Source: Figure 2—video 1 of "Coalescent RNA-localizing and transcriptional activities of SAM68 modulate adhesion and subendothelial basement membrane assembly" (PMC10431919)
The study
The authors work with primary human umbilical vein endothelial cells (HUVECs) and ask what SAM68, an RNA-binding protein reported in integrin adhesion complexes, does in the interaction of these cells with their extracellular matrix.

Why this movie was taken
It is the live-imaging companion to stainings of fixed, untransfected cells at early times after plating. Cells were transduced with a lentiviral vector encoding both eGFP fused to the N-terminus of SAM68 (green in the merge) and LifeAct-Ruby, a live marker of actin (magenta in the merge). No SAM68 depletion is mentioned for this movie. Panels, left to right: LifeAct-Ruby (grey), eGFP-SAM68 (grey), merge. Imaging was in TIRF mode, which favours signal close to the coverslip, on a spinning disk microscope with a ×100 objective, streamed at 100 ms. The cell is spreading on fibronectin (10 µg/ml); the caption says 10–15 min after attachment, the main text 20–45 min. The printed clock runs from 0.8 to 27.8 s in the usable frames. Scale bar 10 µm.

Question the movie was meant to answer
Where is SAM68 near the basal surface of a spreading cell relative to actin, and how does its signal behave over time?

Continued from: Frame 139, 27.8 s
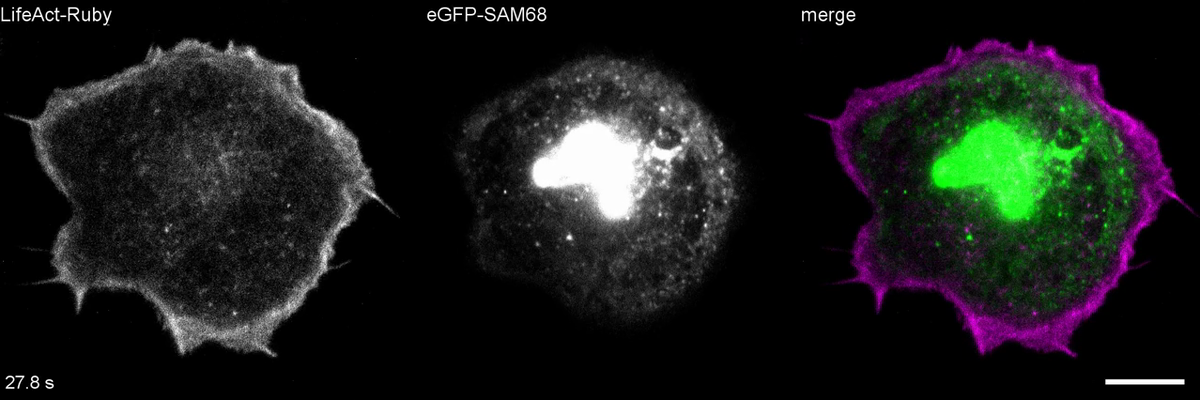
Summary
This endothelial cell has already spread over fibronectin, with actin concentrated in a peripheral band. In spreading cells generally, integrin signalling drives branched actin assembly at such margins. Here the LifeAct margin shows no advance from 0.8 to 27.8 s beyond local changes of about 0.2 µm, an interval probably too short to register spreading. The ventral LifeAct foci do change: several fade and others appear within 5–15 s, without moving.

eGFP-SAM68 fills a saturated central mass, probably nucleus plus perinuclear protein. A fainter pool forms puncta and a diffuse arc inside the actin band. Most distinct puncta keep their place over 0.2 s, then many are lost over seconds while the arc persists. On the SAM68-poor side, about half last the whole movie. A dark-gap punctum, if one particle, alternates pauses with shifts of about 0.6–1 µm. Slow diffusion, binding and passage through the TIRF layer probably all contribute.

The perinuclear extension also remodels, ending as a cup under a SAM68-poor body that has been shrinking since about 16.8 s.

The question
The movie answers this partly. Near the basal surface, SAM68 outside the central mass lies mostly inside the actin rim: on the arc side LifeAct peaks 1–2 µm from the cell edge and SAM68 about 4–5 µm in. Small SAM68 puncta meet ventral LifeAct foci no more often than chance.

Over time, the zone is stable while its particles differ by place. Allowing for chance matches, about 60% of arc-side puncta keep their position over 0.2 s, 20% over 2.4 s and 5% across the movie. Below and beside the mass on the SAM68-poor side, the values are about 90%, 77% and 54%. The short-lived steadiness fits slow diffusion, about 0.1 µm²/s; persistence over seconds probably needs tethering or very large particles. I found no net inward or outward drift. One overexpressing cell, with no adhesion or RNA marker, cannot show whether SAM68 visits adhesions, and TIRF exit cannot be told from unbinding.

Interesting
1. The SAM68 band is about four times stronger along one side throughout, and that side is where particles exchange fastest. This could reflect polarised signalling, or simply thicker or closer cytoplasm. The asymmetry is clear, its cause is not. Normalising to a co-expressed soluble fluorescent protein, and tracking later protrusion in many cells, would test it.

2. A dark, SAM68-poor body beside the extension shrinks to about a third of its basal area after 14.4 s, while bright SAM68 closes around it (27.6–27.8 s). A vacuole or macropinosome probably shrinks or lifts away, although SAM68 could coat its surface. I am confident of the shrinkage and cup, moderately of the cause. A membrane dye, fluorescent dextran uptake and a soluble fluorescent protein would separate these.

3. The large punctum below the central mass stays fixed for 27 s while actin foci come and go beside it: one about 0.8 µm away peaks at 14.2 s and is gone by 24.8 s, and another on the opposite side brightens by 22.0 s. A lasting site that repeatedly triggers actin, such as an endocytic or adhesion-linked patch, would explain this; so would coincidence. SAM68 can bind intersectin-1, a scaffold first described in endocytosis, and is poorly soluble in vitro (PMC7904728), so an overexpression aggregate is equally open. The persistence and actin changes are well supported, the link is weak. Clathrin and paxillin markers, RNA labelling, photobleaching recovery and endogenously tagged SAM68 would help.

